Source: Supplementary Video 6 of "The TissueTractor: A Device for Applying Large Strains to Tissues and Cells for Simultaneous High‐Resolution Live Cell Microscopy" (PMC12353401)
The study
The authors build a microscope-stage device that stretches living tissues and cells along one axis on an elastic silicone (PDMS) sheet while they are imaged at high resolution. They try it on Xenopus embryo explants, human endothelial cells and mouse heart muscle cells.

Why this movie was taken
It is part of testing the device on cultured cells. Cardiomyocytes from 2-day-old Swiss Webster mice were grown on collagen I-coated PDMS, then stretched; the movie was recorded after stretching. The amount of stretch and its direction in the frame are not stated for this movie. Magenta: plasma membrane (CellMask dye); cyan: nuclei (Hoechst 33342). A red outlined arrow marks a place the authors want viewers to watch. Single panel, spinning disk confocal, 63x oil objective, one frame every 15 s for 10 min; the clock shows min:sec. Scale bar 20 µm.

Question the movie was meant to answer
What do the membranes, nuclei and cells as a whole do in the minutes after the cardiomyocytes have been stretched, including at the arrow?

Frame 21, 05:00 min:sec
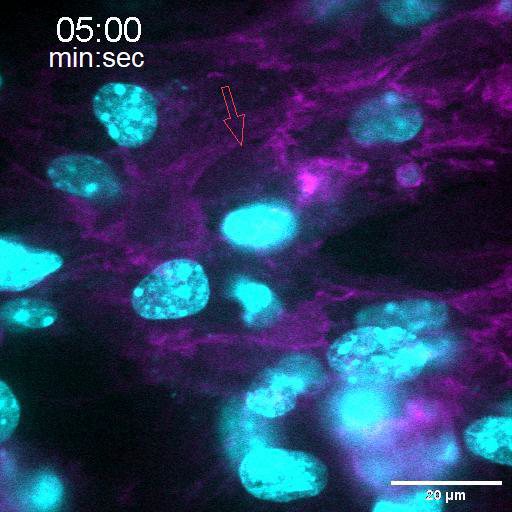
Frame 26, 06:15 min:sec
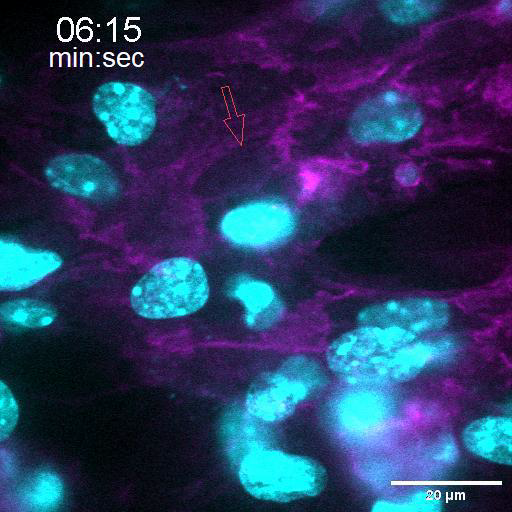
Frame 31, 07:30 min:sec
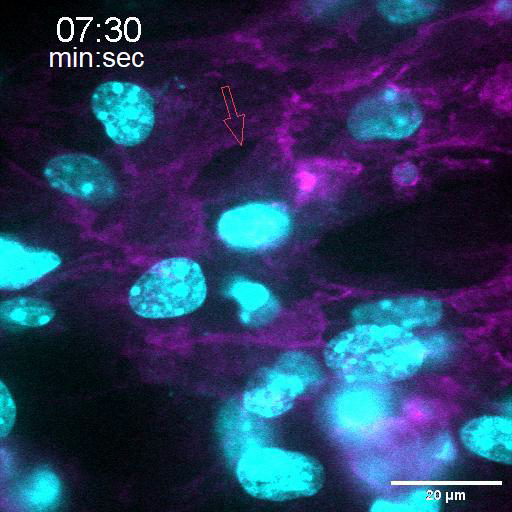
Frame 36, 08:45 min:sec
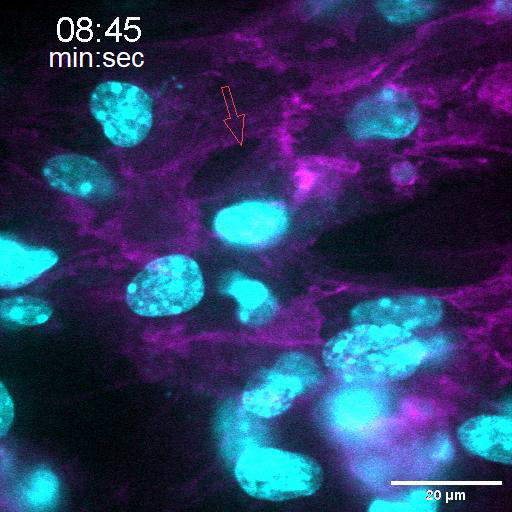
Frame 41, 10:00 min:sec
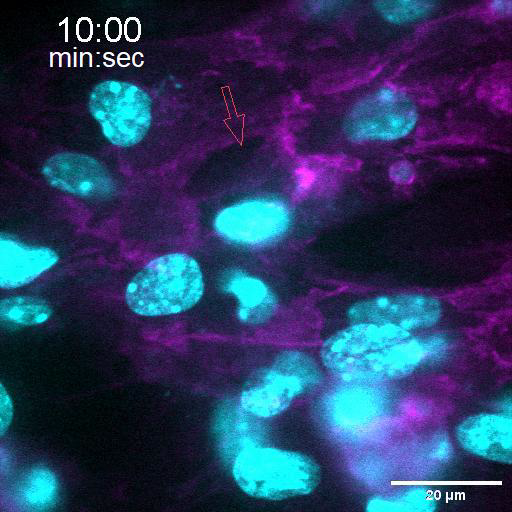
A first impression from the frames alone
The cell beside the rupture keeps moving reversibly, with no lasting contracture and no resealing. Seen: after 07:00 the bright and pale nuclei still approach and part, and the gap stays open to 10:00. No brighter rim, ruffle or advancing edge appears along it. Established: an unsealed plasma membrane wound lets calcium in, and calcium overload drives cardiomyocytes into sustained contracture. Inference: survival of the movement argues that the opening is a detached or torn thin edge, a gap between cells, or a hole with a sealed rim, not an open wound in that contracting cell. The torn sheet could also belong to a non-muscle cell.

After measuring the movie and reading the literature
Heart cells twitch beside a tear, then quieten
In one tear in a stretched layer of mouse heart cells, two neighbouring nuclei still moved together and apart once in the first minute and then became quieter while the gap stayed open for three minutes, and the movie cannot show whether the torn cell itself beats or has resealed.

One tear, one movie. Three tests this claim needs, namely dye entry, calcium and cell identity, cannot be run here. A fourth, persistence of movement to the end, came out partly against it.

A gap opens under the arrow from 06:30. After registering on the membrane it is absent through frame 26, about 25 µm² by frame 30 and near 30 µm² to 10:00. It begins along the border with the upper-left cell, and the dim sheet draws back. No dye-bright rim forms (32). The tear is no focus or display effect (3, 7, 32). At the strictest threshold the darkest area shrinks from 15.9 to 7.3 µm², probably because background rises, so I claim only that the gap does not visibly close.

The bright and pale nuclei part and approach once more with full size at frames 30-32 (192.0, 196.5, 191.1 px). Over all frames after the tear the detrended variation looks like that before (1.64 against 1.77 px). But in the last two minutes 0 of 8 steps exceed 1.5 px, against 14 of 27 before the tear, and the pair shortens over the last five steps to its smallest distance (33, 36). With 15 s sampling and a window chosen afterwards, chance is the likeliest cause; an earlier quiet spell was almost as quiet. The nucleus keeps its area (21). So 'keeps moving reversibly, with no lasting contracture' holds for about the first minute and is undecided at 10:00.

The interpretation needs the moving cell to be the torn cell. Points around the bright nucleus shift nearly together, and most shortening lies towards the pale nucleus (21), so the cell may be pulled by a neighbour; some shortening of its own after the tear is not excluded. 'No resealing' is also untestable: a sealed cut edge would look the same. A detached or torn thin margin, a cell-cell gap or a sealed hole remains the likeliest group, resting on the border origin and the missing dye-bright edge, unlike FM dye at laser wounds in muscle fibres (PMC9100510). Cause and owner are untested.

The authors already state that membranes tore and most cells kept beating, and mark this site (4, 8, 34). Figure 4 shows another cardiomyocyte series and does not plot the tear (5, 22, 37). In nine literature searches I found no paper on this exact event, but muscle membrane repair with function kept is an established theme (27). What remains new is a measurement of one event. Interest is low.

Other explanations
1. Rupture of the bright-nucleus myocyte that resealed quickly along the cut edge, the sheet staying missing. About 0.15. For: authors say 'membrane rupture site'; repair of µm-sized wounds is known in muscle (PMC6831538). Against: no dye-bright patch. Below this movie's resolution, so 'no resealing' cannot be read.
2. Sheet belongs to a non-muscle cell; a neighbour makes the movement. About 0.3, overlapping with the best explanation. For: thin and dim; before the tear it does not move with the bright nucleus (flow +0.74, +0.90 px against -1.91, +1.09; dy, dx), and after it hardly moves (noisy). Against: no marker; Ara-C in the medium limits fibroblasts.
3. Unsealed wound with a slow loss of movement or beginning contracture. About 0.12. For: 0 of 8 late large steps and last 5 steps all shortening (33, 36). Against: nucleus area unchanged, end distance only 0.3 px below the earlier minimum, quieter spells occurred before the tear, no dye build-up at the edge.
4. Late quiet is chance or aliasing of beating sampled every 15 s. About 0.6 as the cause of the quiet: only 8 steps, window chosen afterwards.
5. Focus or display change imitating a gap: below 0.05 (3, 7, 32).
6. Stage jitter imitating movement: below 0.05 (13, 33).

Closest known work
Nearest: PMC12353401 (source, opened): same event and the statement that beating continues; left as new are only the measurements, including the quieter last two minutes, and the caution about which cell moves.
PMC6831538 (opened, passages): review; µm-sized sarcolemma wounds can reseal with function kept, mostly from skeletal muscle. Differs: not this stretched culture.
PMC9100510 (opened, passages): laser wounds in muscle fibres scored by FM4-64 accumulation. Differs: skeletal fibres, different dye.
PMC4748238 (opened, passage): neonatal cardiomyocytes under static stretch; leaves rupture at high stretch to later work.
PMC9541716 (opened, passages): stretched murine cultures with spontaneous activity, uniaxial strain limited to 5%; no tearing in the passages found.
PMC6403391, PMC8177425 (abstracts only): laser removal of Z-discs in neonatal cardiomyocytes; intracellular damage. PMC12325465 (abstract only): calcium overload and hypercontracture.

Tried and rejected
My first conclusion, that movement was unchanged because detrended SD did not differ (13), was withdrawn after step-by-step tests (33, 36). Optical flow: sign verified on a known shift, but only 2 post-tear frame pairs qualified (against 11 before), too noisy to locate the contracting cell (15). After the tear the left membrane patch also moved (-1.54, -1.74 px), so flow is not a clean assignment. Gap area against separation: r = 0.51, n = 11, unpersuasive (16). Area of the right-hand opening: varied with display level, no clear trend (21). Dye near the bright nucleus: not higher after the tear (sheet 0.38 to 0.17 of the reference), but background drift and compression make it unreliable (32).

